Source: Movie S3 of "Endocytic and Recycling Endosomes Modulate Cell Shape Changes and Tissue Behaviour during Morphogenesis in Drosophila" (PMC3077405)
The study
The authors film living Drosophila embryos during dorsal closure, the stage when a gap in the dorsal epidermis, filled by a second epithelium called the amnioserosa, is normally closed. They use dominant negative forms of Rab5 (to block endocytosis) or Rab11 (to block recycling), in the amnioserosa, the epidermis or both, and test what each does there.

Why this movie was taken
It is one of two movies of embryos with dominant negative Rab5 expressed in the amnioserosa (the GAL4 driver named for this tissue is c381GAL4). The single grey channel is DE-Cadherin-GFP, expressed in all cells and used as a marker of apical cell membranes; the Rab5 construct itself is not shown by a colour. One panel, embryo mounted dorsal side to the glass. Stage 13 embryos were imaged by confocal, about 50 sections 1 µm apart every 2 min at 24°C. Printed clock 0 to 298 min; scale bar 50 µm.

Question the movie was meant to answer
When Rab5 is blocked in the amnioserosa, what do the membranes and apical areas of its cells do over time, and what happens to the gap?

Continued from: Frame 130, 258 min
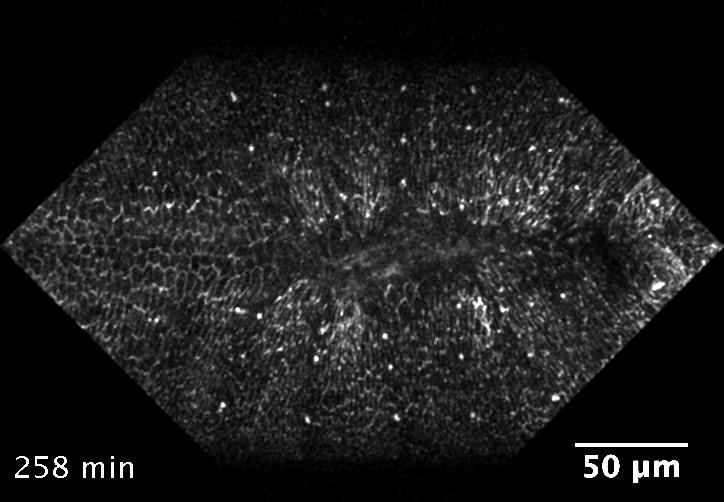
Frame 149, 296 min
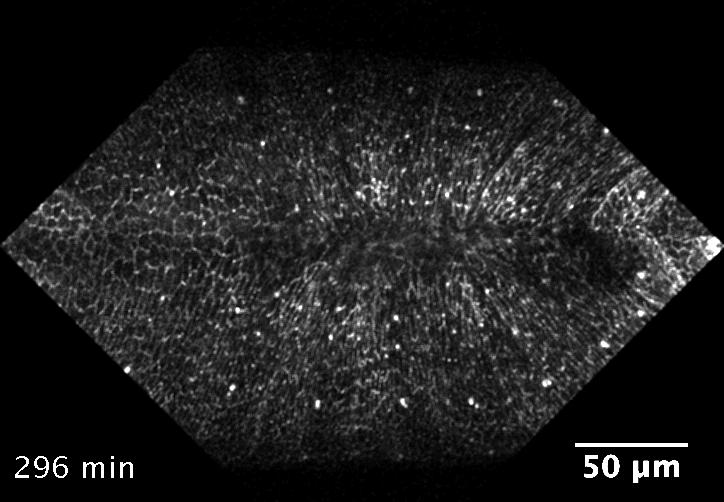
The epidermis is still closing over the buried amnioserosa. Epidermal landmarks on the two flanks converge by about 6–8 µm in 38 min, a little slower than before and now nearly all on one flank. Rolling may skew that balance but cannot explain the convergence. The mid-gap trough narrows from about 20–25 to 15–20 µm, and striated cells now fan in more closely from both sides.

The diffuse DE-Cadherin haze shortens and dims, mostly after 276 min, as if the remaining amnioserosa is shrinking, sinking deeper or losing cells. The epidermis itself distorts locally: a convoluted cluster on the advancing flank loosens toward ordinary striations by 290–296 min, while a group on the opposite flank draws into a tangle that stays. Uneven pull from the remaining amnioserosa, or crowding along the narrowing edge, could pucker these cells.

No continuous seam is resolved mid-gap, although polygonal epidermal cells cross the midline at the end farther from the old bulge, so the gap is closed there and nearly closed at most in the middle. The embryo closes slowly but does not halt, which fits blocked Rab5 hindering late apical shrinkage rather than preventing contraction; incomplete inhibition is also possible. A dark hollow at the other end is probably an epidermal fold.

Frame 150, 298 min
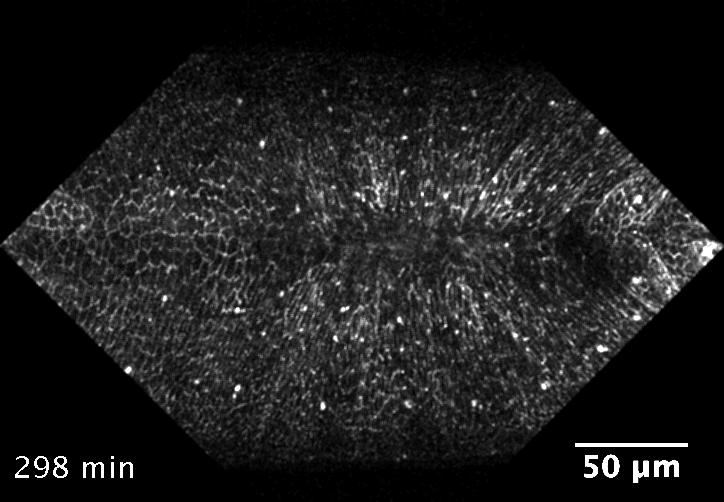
The epidermis makes no measurable closing advance in these two minutes. Instead, the tissue shifts slightly: epidermal landmarks on the two flanks move about 1–2 µm in opposite directions along the gap, while the tissue beyond the hollow moves a similar distance toward it and sideways. Rigid rotation does not fit well, so a brief deformation or small embryo movement is likelier. The hollow changes outline with its borders, which still suits an epidermal fold.

Thin DE-Cadherin streaks are somewhat clearer along the mid-gap trough, which could be the epidermal edges starting to meet or the remaining amnioserosa, but one frame cannot show a sealed seam there.

The movie therefore ends with the gap bridged by epidermal cells at one end and narrow but not demonstrably closed in the middle. The amnioserosa contracted, slowed after about 114 min and kept some marginal junctions folded for long periods. A control embryo of the same study seals a straight midline seam by about 200–210 min without slowing at that width. The delay therefore fits Rab5 uptake helping junctions shorten as apical area falls, though one control and no measure of Rab5 inhibition leave this short of proof.

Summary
The amnioserosa shrinks its apical surfaces, drawing in the flanking epidermis; in wild type, an actin cable and zippering at the canthi assist. With Rab5 blocked, the sheet still contracts. Its wavy DE-Cadherin junctions straighten by 32–76 min, at first without loss of cell area. The gap then narrows from about 110 to 71 µm between 60 and 92 min, at about 1.2 µm/min and up to 1.4. Individual cells narrow and re-expand out of step.

Closure slows by 114 min, at about 58 µm, and falls to 0.2–0.3 µm/min between 138 and 220 min. Central cells stop shrinking while marginal cells keep folded junctions. Shortening of the gap is late: by 182 min one canthus is retreating, and one edge of the sheet is notched. After about 226 min the amnioserosa sinks from view, though loss of DE-Cadherin or of cells could contribute. The epidermis keeps converging until 296 min; a narrow trough remains mid-gap at 298 min.

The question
Membranes: early waviness straightens, as in a control embryo of the same study, so it is not a Rab5 effect. Later, brief zigzags reverse with pulsing, but marginal junctions fold from about 114 min and stay folded until they fade. Central junctions become only slightly wavier, not clearly more than in the control; the marginal labyrinth is what the control lacks at similar widths. Apical areas: central cells go from about 140–160 µm² to about 78 µm² by 114 min, then stay near 75–80 µm² to 168 min, whereas control cells keep shrinking to about 60 µm² as their gap narrows to 43 µm. Gap: here it takes roughly 95 min to narrow from 55 to 30 µm, against 20 min in the control, which seals a midline seam by about 200–210 min. Complete mid-gap closure is not shown here at 298 min.

This fits Rab5 uptake letting junctions shorten with area. In another study, amnioserosa cells with Rab5 blocked kept ruffled junctions and stalled with the gap still wider than 50 µm (PMC6291457), so inhibition here is probably milder. Edge compression could sustain the folds, and one control cannot exclude embryo-to-embryo variation.

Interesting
Zippering lags. With the gap about 83–90 µm wide, the control has already closed a seam of about 40 µm at one canthus and its gap is about 160 µm long; here it is still about 220 µm long with no seam. The epidermis was not targeted, so the sheet's altered shape or tension may hold the canthi apart. Confidence is moderate, from one embryo each; measuring more embryos and cutting the edge would test it.

Epidermal cells pucker into fans and tangles beside the shrinking gap (220–298 min), while the control's flanks stay evenly striated; the companion embryo with Rab5 blocked in the amnioserosa also draws its epidermis into radiating folds. Slow, uneven pull from a sheet that will not finish shrinking is a likely cause. At the far end, polygonal epidermal cells cross the midline from about 230–240 min, so zippering probably did succeed there. Tracking epidermal cells with segment labels would test both.

One edge of the sheet caves inward at an interrupted DE-Cadherin line (182 min) without visible recoil, and much farther than the epidermis beside it advances. Local sinking is likelier than detachment, with moderate to low confidence. Cross-sections through the stacks, plus membrane and actin markers, would show whether the tissues stay attached.

